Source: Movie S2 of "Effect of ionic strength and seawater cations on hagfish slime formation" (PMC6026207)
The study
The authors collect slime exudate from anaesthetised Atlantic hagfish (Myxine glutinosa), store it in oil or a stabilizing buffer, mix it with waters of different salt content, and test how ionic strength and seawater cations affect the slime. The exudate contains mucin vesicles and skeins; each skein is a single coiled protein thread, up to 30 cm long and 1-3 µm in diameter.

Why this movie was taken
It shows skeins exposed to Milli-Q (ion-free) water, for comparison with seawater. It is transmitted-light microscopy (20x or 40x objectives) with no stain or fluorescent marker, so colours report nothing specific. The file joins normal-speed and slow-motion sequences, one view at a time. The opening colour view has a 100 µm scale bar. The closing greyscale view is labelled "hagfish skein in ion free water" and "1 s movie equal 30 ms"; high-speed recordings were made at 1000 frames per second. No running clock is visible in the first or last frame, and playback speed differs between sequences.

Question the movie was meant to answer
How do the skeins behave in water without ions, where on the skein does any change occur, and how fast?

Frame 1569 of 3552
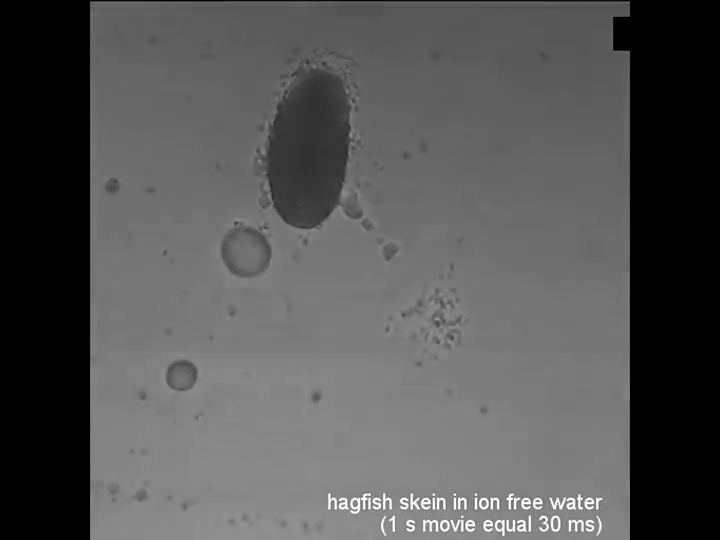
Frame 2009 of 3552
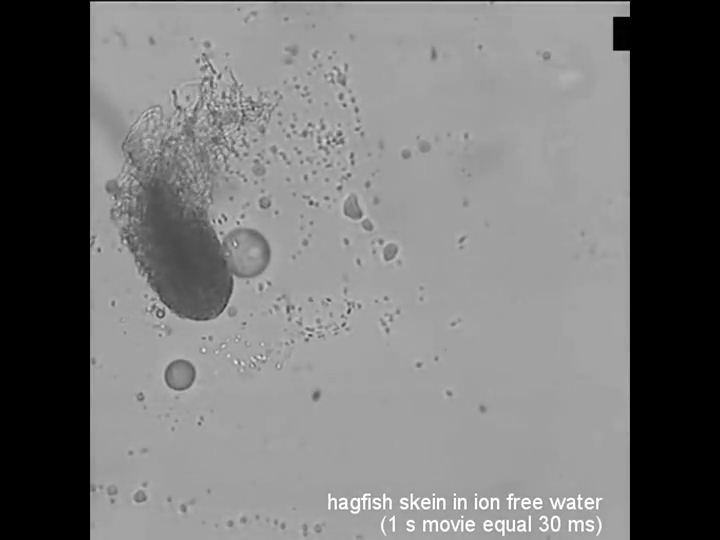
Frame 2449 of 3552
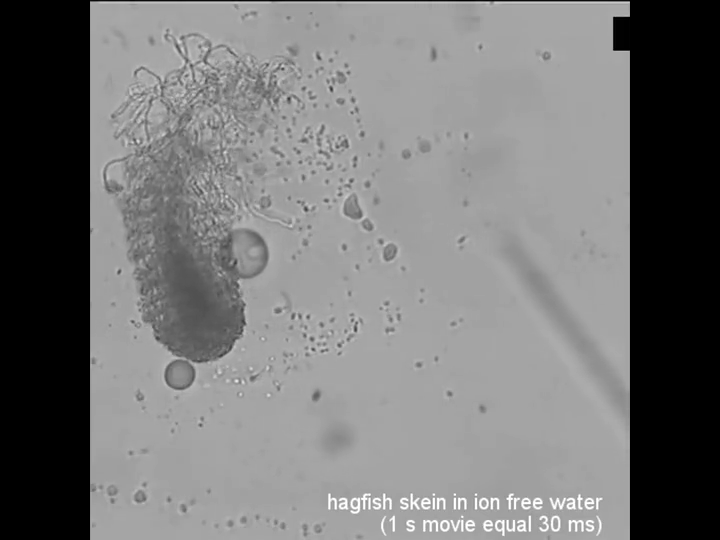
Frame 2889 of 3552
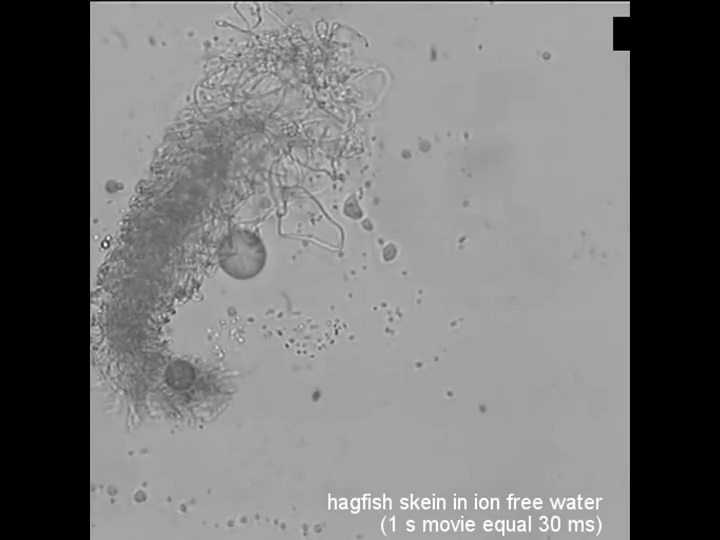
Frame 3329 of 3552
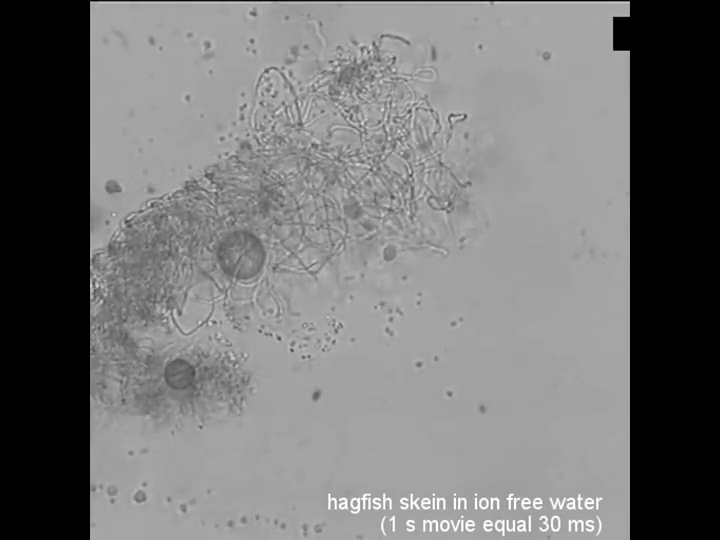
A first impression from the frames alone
The skein opens through an ordered, ribbed intermediate before it becomes a tangle. Between the smooth packed ovoid and the disordered mesh, the fourth skein becomes a longer, translucent body with regular side-by-side ribs along its flank. The third skein shows a similar bristled rim at frame 866. Loops therefore seem to separate while keeping their stacking order, and the body lengthens before most loops detach. Known gland thread cell architecture has ordered stacked loops, so rib spacing could report layer spacing directly. An axially swelling intermediate is a different mechanism from paying out thread one loop at a time, and it suggests that loss of adhesion and loss of order are separate steps. The swelling mechanism is inferred.

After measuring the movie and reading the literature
Hagfish thread balls may open in layers
In ion-free water one closely tracked hagfish thread ball grew longer and showed semi-regular ribs along its side before it became a tangle, and three other thread balls in very dilute salt looked layered by eye.

A hagfish skein is one thread laid in about 500 loops, arranged in conical layers of 15-20 turns. Does it come apart loop by loop in ion-free water, swell as a ball, or open as a stack?

What failed comes first. The ribs are not periodic enough to pass a noise test in single frames. The packed layer pitch was never resolved, so the proposed match to electron microscopy cannot be made here.

What is seen: in the fourth skein of Movie S2 the packed ovoid becomes a longer, paler body with scallops on its flank. The grooves between scallops travel as continuous streaks for hundreds of frames, so they are material and not compression flicker. Whole-profile similarity beats its control over 60 frames, not over 120. Groove spacing grew in 4 of 7 pairs, was flat in 2 and shrank in 1. Of the checked tracked segments, 10 of 13 lengthened up to frame 2521 and 16 of 24 afterwards. The body mask doubled in length, partly through frayed thread, against a one-third rise in width.

How general is it? Among 11 low-salt skeins in S2 and S3, 4 look ribbed or layered by eye. In six others or earlier stages measured before break-up, length grew somewhat more than width in 4 and less in 2. The strongly lengthwise opening therefore belongs to the fourth skein; elsewhere swelling is closer to even, which fits the paper's swelling account better than my first draft did. In S4, at high salt, sampled skeins stay compact, but one shows a late scalloped outline.

Interpretation: with a scale borrowed from Fig. 3a, ribs are far wider than a single 1-3 µm thread, so each must hold many loops. Rims of conical layers are the best reading, at about 55%; buckled clumps of released loops are the main rival. The first reader's "loops keep their stacking order" is not shown for loops. Loss of adhesion and loss of order overlap: loose loops at the apex coexist with a packed blunt end. Cause is untested.

The paper describes radial swelling and uncontrolled two-sided uncoiling, draws a randomly wrapped ovoid, and pictures the lengthened skein without comment. The layered architecture is known from PMC4931674. What may be new is following layer-like ribs in motion, in one skein. Key papers on skein deployment could not be opened. The decisive test is rib spacing over time in the original files, over several skeins and salt levels.

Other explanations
1. Buckles or clumps of swollen, released loops that look ribbed. For: irregular spacing, one pair shrinking, the body bends. Against: grooves persist in sequence. About 30%.
2. Compression or diffraction. For: no significant periodicity. Against: grooves move with the body over hundreds of frames while droplets stay fixed. About 7%.
3. Flow or contact stretches the body. For: the fourth skein bends and touches droplets, and S3 skeins 1975 and 2425 also touch droplets. Against: the paper reports no substantial external flow, and the S3 skein at 3025-3505 enlarges in both directions without droplet contact. About 8% as sole cause.
4. Two-way swelling, close to the paper's wording. Supported for size change in most other skeins; it can coexist with layer opening and does not by itself make ribs.

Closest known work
PMC6026207 (opened): the same movie; swelling and two-sided uncoiling reported, ribs pictured but not described.
PMC4931674 (opened in passages): nearest independent paper; about 500 staggered loops, 15-20 conical turns, glue plus stored strain, DIC image of a partly unraveled skein (not seen). What is left as new is only that ribs compatible with those layers can be followed in motion in one skein.
PMC5550916 (opened in passages): M. glutinosa skeins unravel by a water-soluble glue; SEM of skeins unraveled with MilliQ (picture not seen).
PMC12752651 (opened in passages): peeling under flow; differs.
PMC10005773 (opened in passages): epidermal threads; differs.
Bernards 2014/2018, Winegard and Fudge 2010 and Winegard 2014 were not opened and may already show it.

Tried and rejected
Withdrawn after the count: that skeins in general lengthen far more than they widen (size change is nearly even or reversed in other skeins), that an opening front is shown (left flank only), and that rib spacing rises everywhere to a plateau (4 of 7 pairs).
Discarded: first edge finder caught the black border; loose tracking drifted to debris; third-skein masks broke up after 871; S3 1975 masks merged with droplets. Failed: single-frame Fourier test, S3 axial banding test, correlation at 120-180 frames. Only every 6th (S2, S3) or 7th (S4) frame was available.

